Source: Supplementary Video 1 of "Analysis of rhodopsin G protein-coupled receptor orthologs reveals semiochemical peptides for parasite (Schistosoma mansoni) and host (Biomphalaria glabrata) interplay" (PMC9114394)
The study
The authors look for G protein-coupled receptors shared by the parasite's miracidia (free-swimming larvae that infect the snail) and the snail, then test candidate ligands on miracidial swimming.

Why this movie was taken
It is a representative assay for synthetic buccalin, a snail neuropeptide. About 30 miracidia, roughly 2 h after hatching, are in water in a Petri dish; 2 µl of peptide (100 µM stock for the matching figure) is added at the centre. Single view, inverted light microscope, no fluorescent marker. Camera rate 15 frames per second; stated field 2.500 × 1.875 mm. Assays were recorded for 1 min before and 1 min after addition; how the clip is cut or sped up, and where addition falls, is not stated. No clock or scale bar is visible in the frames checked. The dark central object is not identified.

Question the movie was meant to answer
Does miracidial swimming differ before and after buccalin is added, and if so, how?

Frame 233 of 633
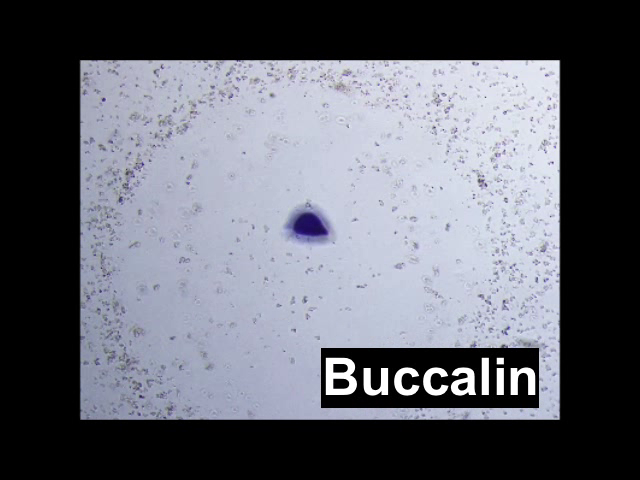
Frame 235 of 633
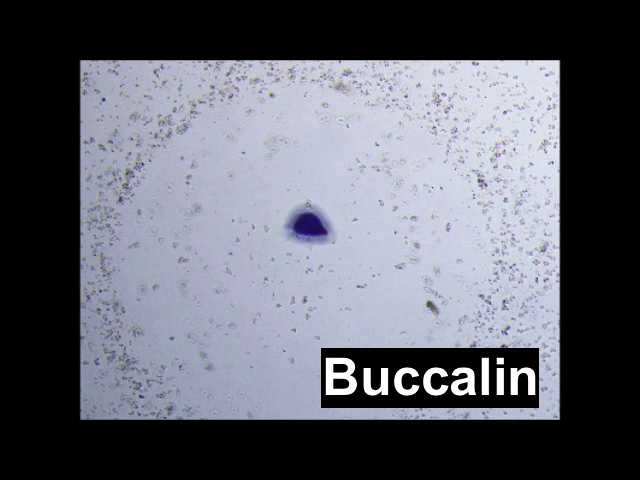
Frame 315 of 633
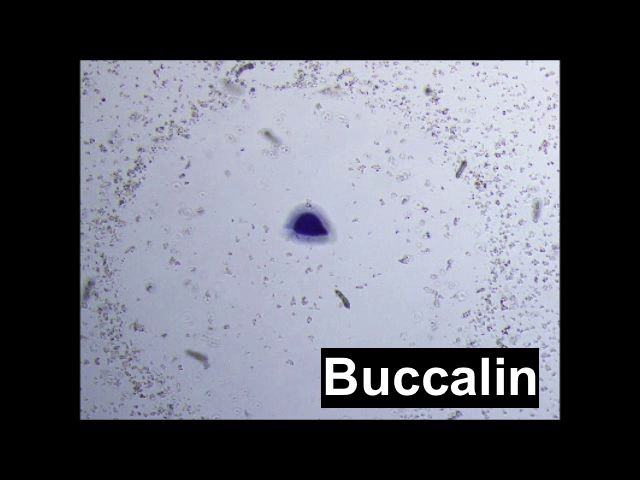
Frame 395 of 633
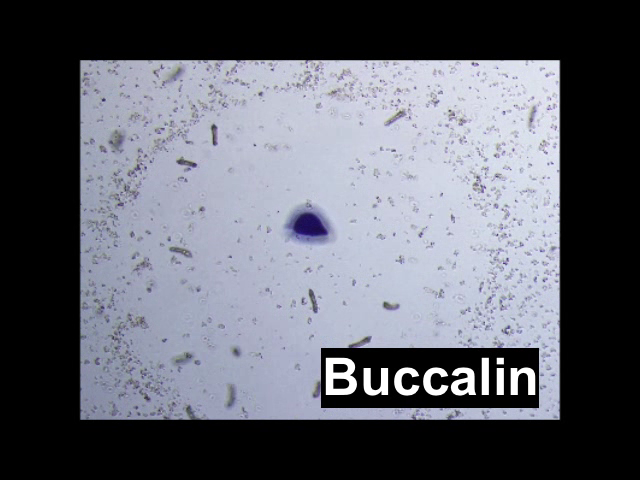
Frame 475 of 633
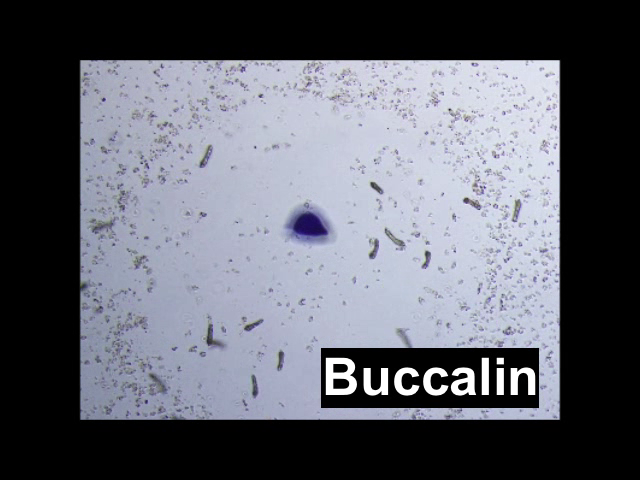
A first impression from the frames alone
Straight transits give way to slow, repeatedly turning swimming and a lasting local crowd. Seen: before delivery usually none to two larvae (at most five) crossed on fast, nearly straight paths. Afterwards two trackable larvae doubled back within small areas, with heading changes of about 70 degrees per step against about 7, and numbers rose to about 9 by frame 315 and 13-15 by frame 395. Floor specks mostly hold their places, so strong flow did not gather them. Inference: buccalin may act through a miracidial receptor on cilia and body-wall muscle. Injection, solvent or nonspecific peptide effects remain open because there is no water-only dish here.

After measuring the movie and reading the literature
Parasite larvae turn and linger near snail peptide
In the one buccalin dish filmed, swimming larvae of the blood fluke turn back more often and build up in view about tenfold after the drop is added, as the source paper itself reports; true slowing is not established, because the paper's own speed plot shows little change.

No water drop, scrambled peptide or second buccalin dish was filmed, so what follows is one dish plus three comparison movies, and cause is not tested by the pixels.

Miracidia of Schistosoma mansoni have hours to find a snail. In plain water they swim nearly straight; near snail cues they turn often and so stay put. The first reader saw that switch in the buccalin movie and added that the larvae slow down and crowd.

The crowd is there. After the drop at frames 223-233, mean numbers in view went from 1.20 to 3.5, 7.6 and 12.4, with a detector type checked by overlay. So is the turning, on few tracks: 2 of 12 heading changes exceeded 45 degrees before, 22 of 43 soon after.

Slowness is another matter. Net displacement per sampled step fell from 105 to about 40 pixels, but body axis and displacement also disagreed more, as in larvae that curl between samples. The clip appears to be sped up, so path length is lost. The paper's velocity graph shows 0.083 to 0.077 cm/s for buccalin and a larger fall for water; its text says not significant.

The other movies support this only in part. FMRFamide gives a large crowd (0.42 to 7.8), but 5 of 9 of its baseline turns were already sharp. Serotonin gives a small rise (0.39 to 2.19) and more turning. Sulfakinin, whose drop also cleared a disc, never shows more than two larvae, though passages rose from 11 to 21. A drop alone is thus unlikely to make the crowd, but some handling effect is not excluded. The paper's unfilmed water control is reported as unchanged.

The best explanation is turning and retention triggered by the peptide solution. With the paper's stay times, about 0.5 arrivals per second and an 11 s stay predict about six larvae, against nine seen (inference). The receptor is untested; a later study suspected that high peptide doses act non-specifically.

All this is in the source paper: Fig 3A draws the tracks, Fig 3C plots the longer stay, and the text describes localized, circular swimming. Snail peptide P12 gave turning and congregation in the same assay in 2019.

One detail goes undiscussed. The crowd is thinner near the centre: inner-to-outer density was 1.07 before, then 0.31, 0.39 and 0.63, as Fig 3A also shows. It rests on one dish. The finding is ordinary and already reported.

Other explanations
1) Flow or injection disturbance, about 0.1. For: the drop clears a disc of debris; serotonin and sulfakinin drops are also followed by modest rises (0.39 to 2.19 per frame; 11 to 21 passages). Against: debris then holds its place while numbers climb for about 250 frames; a sulfakinin drop gives a similar disc and no crowd; paper says water had no effect, not filmed.
2) Non-specific response to concentrated peptide, about 0.35 (a rival to the receptor, not to the turning). For: PMC13026224 found the same turning with nearly all peptides at 0.1-3 mg/ml and suspected a generic effect; the 100 uM stock is about 0.12 mg/ml (estimate). Against: sulfakinin at the same stock is reported inactive. The paper's buccalin effect on time is weak below 100 uM (1 uM P=0.0489, 10 uM P=0.2964).
3) Focus or detection artefact for the whole crowd, about 0.03. Refocus precedes the baseline; larvae are plain by eye; focus depth may add some.
4) True slowing, about 0.3. For: net step falls from 105 to about 40 px; FMRFamide 116 to 33 px; P12 slows larvae in PMC6358113. Against: File S4 bars, 0.083 to 0.077 cm/s for buccalin, 0.091 to 0.077 in water; text says not significant.

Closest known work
Nearest: PMC9114394 (opened), the same movie and result; differs only on "slow", which it does not support. PMC6358113 (opened): same assay with snail mucus, an HPLC fraction and peptide P12; more turning, tortuous paths, congregation at the drop, reduced speed; other peptide. PMC12704881 (opened in part): names this chemoklinokinesis and says swimming changes only in gradients of snail signals. PMC13026224 (opened in part): externally added miracidial neuropeptides give less speed and more turning, suspected generic at high dose. PMC2919380 (search abstract only): FMRFamide-like peptides contract schistosome muscle fibres. What is left as new: only the sparse centre, drawn in Fig 3A but not discussed.

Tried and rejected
Long-window background subtraction counted displaced debris as larvae; replaced. Link limits of 60 and 90 px truncated fast baseline steps; replaced by mutual unambiguous links up to 150 px. FMRFamide frames 451-461 excluded because moving-stage counts were inflated. Body shortening: median length in the clearing 29.3 before, 27.4-28.5 px after, 10th percentile 26.2 to about 20-22, more bent or stubby shapes; confounded by focus and tilt, not claimed. Sulfakinin detector checked afterwards: it finds the visible larva at frame 2125, and a looser threshold changes little (0.20 to 0.28), but some marks are doubtful (one lies on the central mark at frame 1429), so its passages are approximate.

